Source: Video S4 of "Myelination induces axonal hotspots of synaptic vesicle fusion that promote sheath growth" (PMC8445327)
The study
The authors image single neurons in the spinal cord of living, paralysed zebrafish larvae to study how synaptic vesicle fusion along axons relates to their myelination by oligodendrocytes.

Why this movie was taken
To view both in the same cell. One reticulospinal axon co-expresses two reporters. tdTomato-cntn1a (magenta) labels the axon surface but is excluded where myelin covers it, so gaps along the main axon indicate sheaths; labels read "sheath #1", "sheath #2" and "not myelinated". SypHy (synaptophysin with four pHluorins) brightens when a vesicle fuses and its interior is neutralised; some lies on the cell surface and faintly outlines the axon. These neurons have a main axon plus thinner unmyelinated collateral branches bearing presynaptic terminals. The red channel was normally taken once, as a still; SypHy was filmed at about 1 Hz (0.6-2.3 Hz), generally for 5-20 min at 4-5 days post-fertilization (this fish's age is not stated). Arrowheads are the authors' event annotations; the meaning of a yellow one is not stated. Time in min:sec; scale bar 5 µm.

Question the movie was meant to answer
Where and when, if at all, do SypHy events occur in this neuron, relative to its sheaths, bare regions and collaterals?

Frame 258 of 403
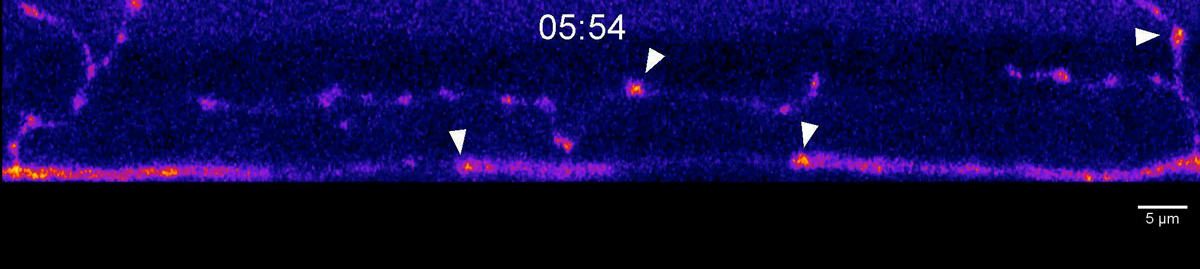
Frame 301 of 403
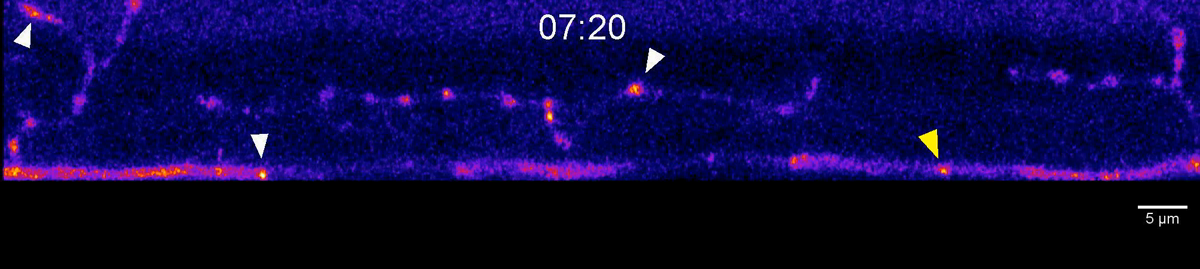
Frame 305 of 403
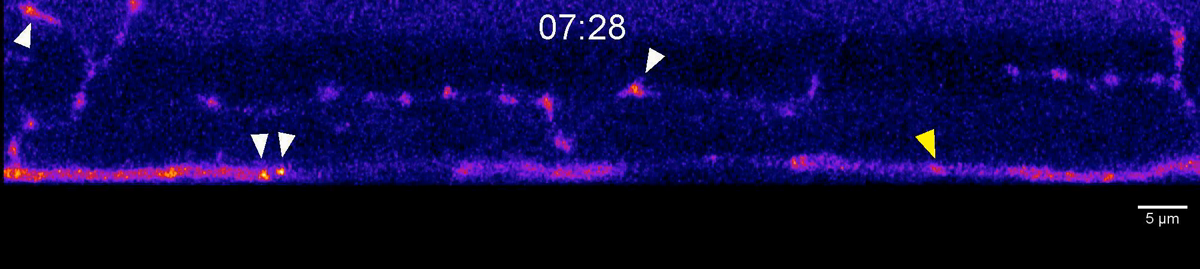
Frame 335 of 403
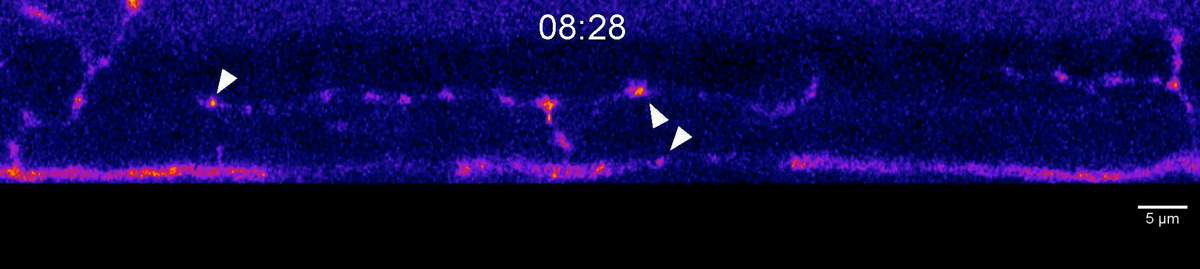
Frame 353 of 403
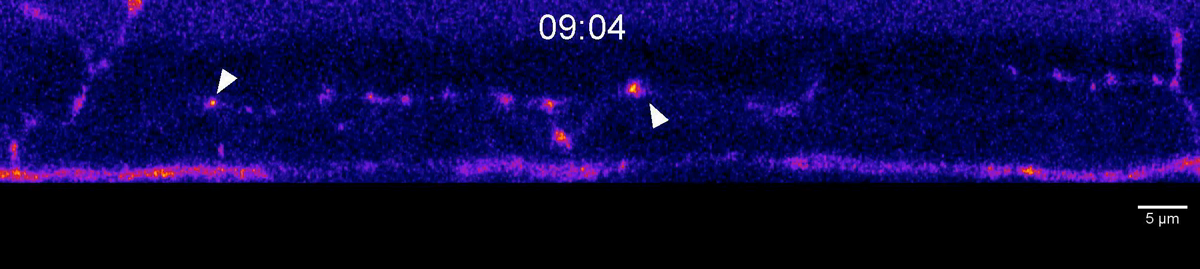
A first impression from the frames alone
A compartment at a heminode appears to be shipped under myelin into a synaptic branch. Seen: an unmarked bright SypHy spot sits at sheath #2's outer heminode at 6:44. The notes then track a packet across the whole sheath between 6:46 and 7:02, and signal next appears at the central collateral's base and up its stalk (7:10-7:24). Established: axons move vesicular cargo by motors, and SypHy is bright only in near-neutral compartments. Inference: membrane released or retrieved at a heminode could be handed to a presynaptic branch, so shaft and bouton vesicle pools would be shared and myelinated axon would link them. Alternative: a carrier from farther along the axon only passed the heminode. A bright spot on distant bare axon at 6:24 could be that carrier.

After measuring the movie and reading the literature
Passing vesicle carrier crosses myelin, enters synaptic branch
In one neuron, one bright vesicle-protein carrier came in along distant bare axon, crossed under a myelin sheath and climbed into a synaptic side branch, so it was not made at the sheath edge as first suggested.

What could not be tested comes first. The movie has no second colour on the carrier, so its identity is inferred; no motor was perturbed; no bouton rose lastingly after arrival; and no other movie gave a complete repeat (0 of 3, by eye).

The first reader saw a bright unmarked SypHy spot at the outer edge of sheath #2 at 6:44, a packet under the sheath, then signal in the central collateral, and proposed that heminode membrane was shipped into a synaptic branch. The route is real in one carrier. The starting point is wrong.

A kymograph shows one slanting line that begins near the right edge at frame 270, about 39 um from the heminode, and reaches it at frame 283. The bright spot on bare axon at 6:24 is this carrier on its way. That meets the reader's own refutation test. It slowed at the heminode (0.5-0.9 um/s against 1.05-2.1 before) and again at the inner border, but did not stop at the outer one. A second carrier crossed both borders without slowing, so slowing is 1 of 2 and no rule.

The second half holds better. At 295-296 the spot lies at the foot of the collateral, and over 297-304 a compact signal climbs the stalk and parks below the fork. A search for leftward continuation from the base scored at chance for this carrier, while the same search found known carriers in bare axon and under the sheath. Two weak peaks left of the base at frame 296 were not followed in later frames. With the dim step at 294-295, I put same-object identity at about 0.88.

The second carrier (frames 249-269) reached the base and lowest stalk, but a leftward line from frame 268 is also among the strongest in that search. So the full turn is 1 of 2 carriers in one axon.

The authors know that some SypHy puncta move. They excluded long-moving ones, ascribing them to other vesicles or trafficking, and show vglut1a-positive moving puncta. Figure 2A, of this very axon, contains the line under sheath #2, unmarked, and follows only the main axon. Figures 1, 3, 4, S1 and S2 show no branch turn. Vesicle precursors turning into branches are established in C. elegans, and circulating used dense-core vesicles in flies. What is new is one example in a myelinating vertebrate axon, not evidence that heminodes export membrane to synapses.

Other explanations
1) Compartment released or retrieved at the heminode and shipped (first reader). For: brightest and slow there at 283-286. Against: tracked for 13 frames before, over about 39 um; a slower object smears less and looks brighter. Extra membrane picked up in passing is not excluded. About 0.03 for origin there.
2) Different objects: the axon carrier stops, fades or continues left, and another event lights the stalk. For: dim step at 294-295; weak peaks at 529 and 545 px in frame 296. Against: peak at the base at 295-296, 4-6 sd in the lowest stalk at 296-297, ordered climb, leftward search at chance, no comparable stalk track at other times. About 0.10.
3) Local fusion with diffusion. Against: a compact spot translocates about 60 um. About 0.01.
4) Drift, focus or display artefact. Against: boutons and heminode edges stay put while it moves. About 0.01.
5) Carrier came down the right-hand collateral. First secure sighting is beside that branch point, but no track was found down it and the axon continues out of frame. Cannot tell.
6) Heminodes slow carriers. 1 of 2 only: not supported as a rule.

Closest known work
Nearest opened: PMC11234195 (first part read). In C. elegans PLM, about 40-50% of outward-moving synaptic vesicle precursors turn into the synaptic branch, about 40% pause; retrograde precursors reaching the branch point from the distal process are also counted. Same: vesicle carriers turning at an axon branch in vivo. Differs: worm, no myelin, RAB-3 label. Left as new: one SypHy-bright carrier doing so after passing under a sheath in a vertebrate axon.
PMC8445327 (source, read in parts): same axon and reporter, moving SypHy/vglut1a puncta; the moving ones were set aside and the branch turn is not described.
PMC11544082 (opened, passages): mouse sciatic nerve, retrograde signalling endosomes about 40-48% slower at the nodal constriction. One of our two carriers slowed at sheath edges, one did not.
PMC13202839 (opened, passages): in Drosophila, dense-core vesicles that have already fused move both ways and circulate. Differs: peptide vesicles, no myelin.
PMC6739339 (opened, passages): SypHy in zebrafish reticulospinal axons with sheaths; exocytosis hotspots, not this transport.
PMC6861006, PMC7578807 (abstracts only): vesicles pooled across boutons.

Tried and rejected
Heminode as source: rejected by the upstream track. Slowing at sheath edges as a rule: second carrier did not slow. Second carrier as a clear repeat: withdrawn, it may have gone left. Source in the right-hand collateral: no track found. Bouton brightening after arrival: fork 67.6/64.8 before, 69.6 during, 62.8/62.1 after; left boutons similar; right bouton falling. Repeat in Videos S1, S3, S5: none complete. A greedy 2D tracker locked onto noise at 269-272, so row-profile peaks were used early. One centroid script failed (rerun in 25); one script returned nothing (rerun in 41).

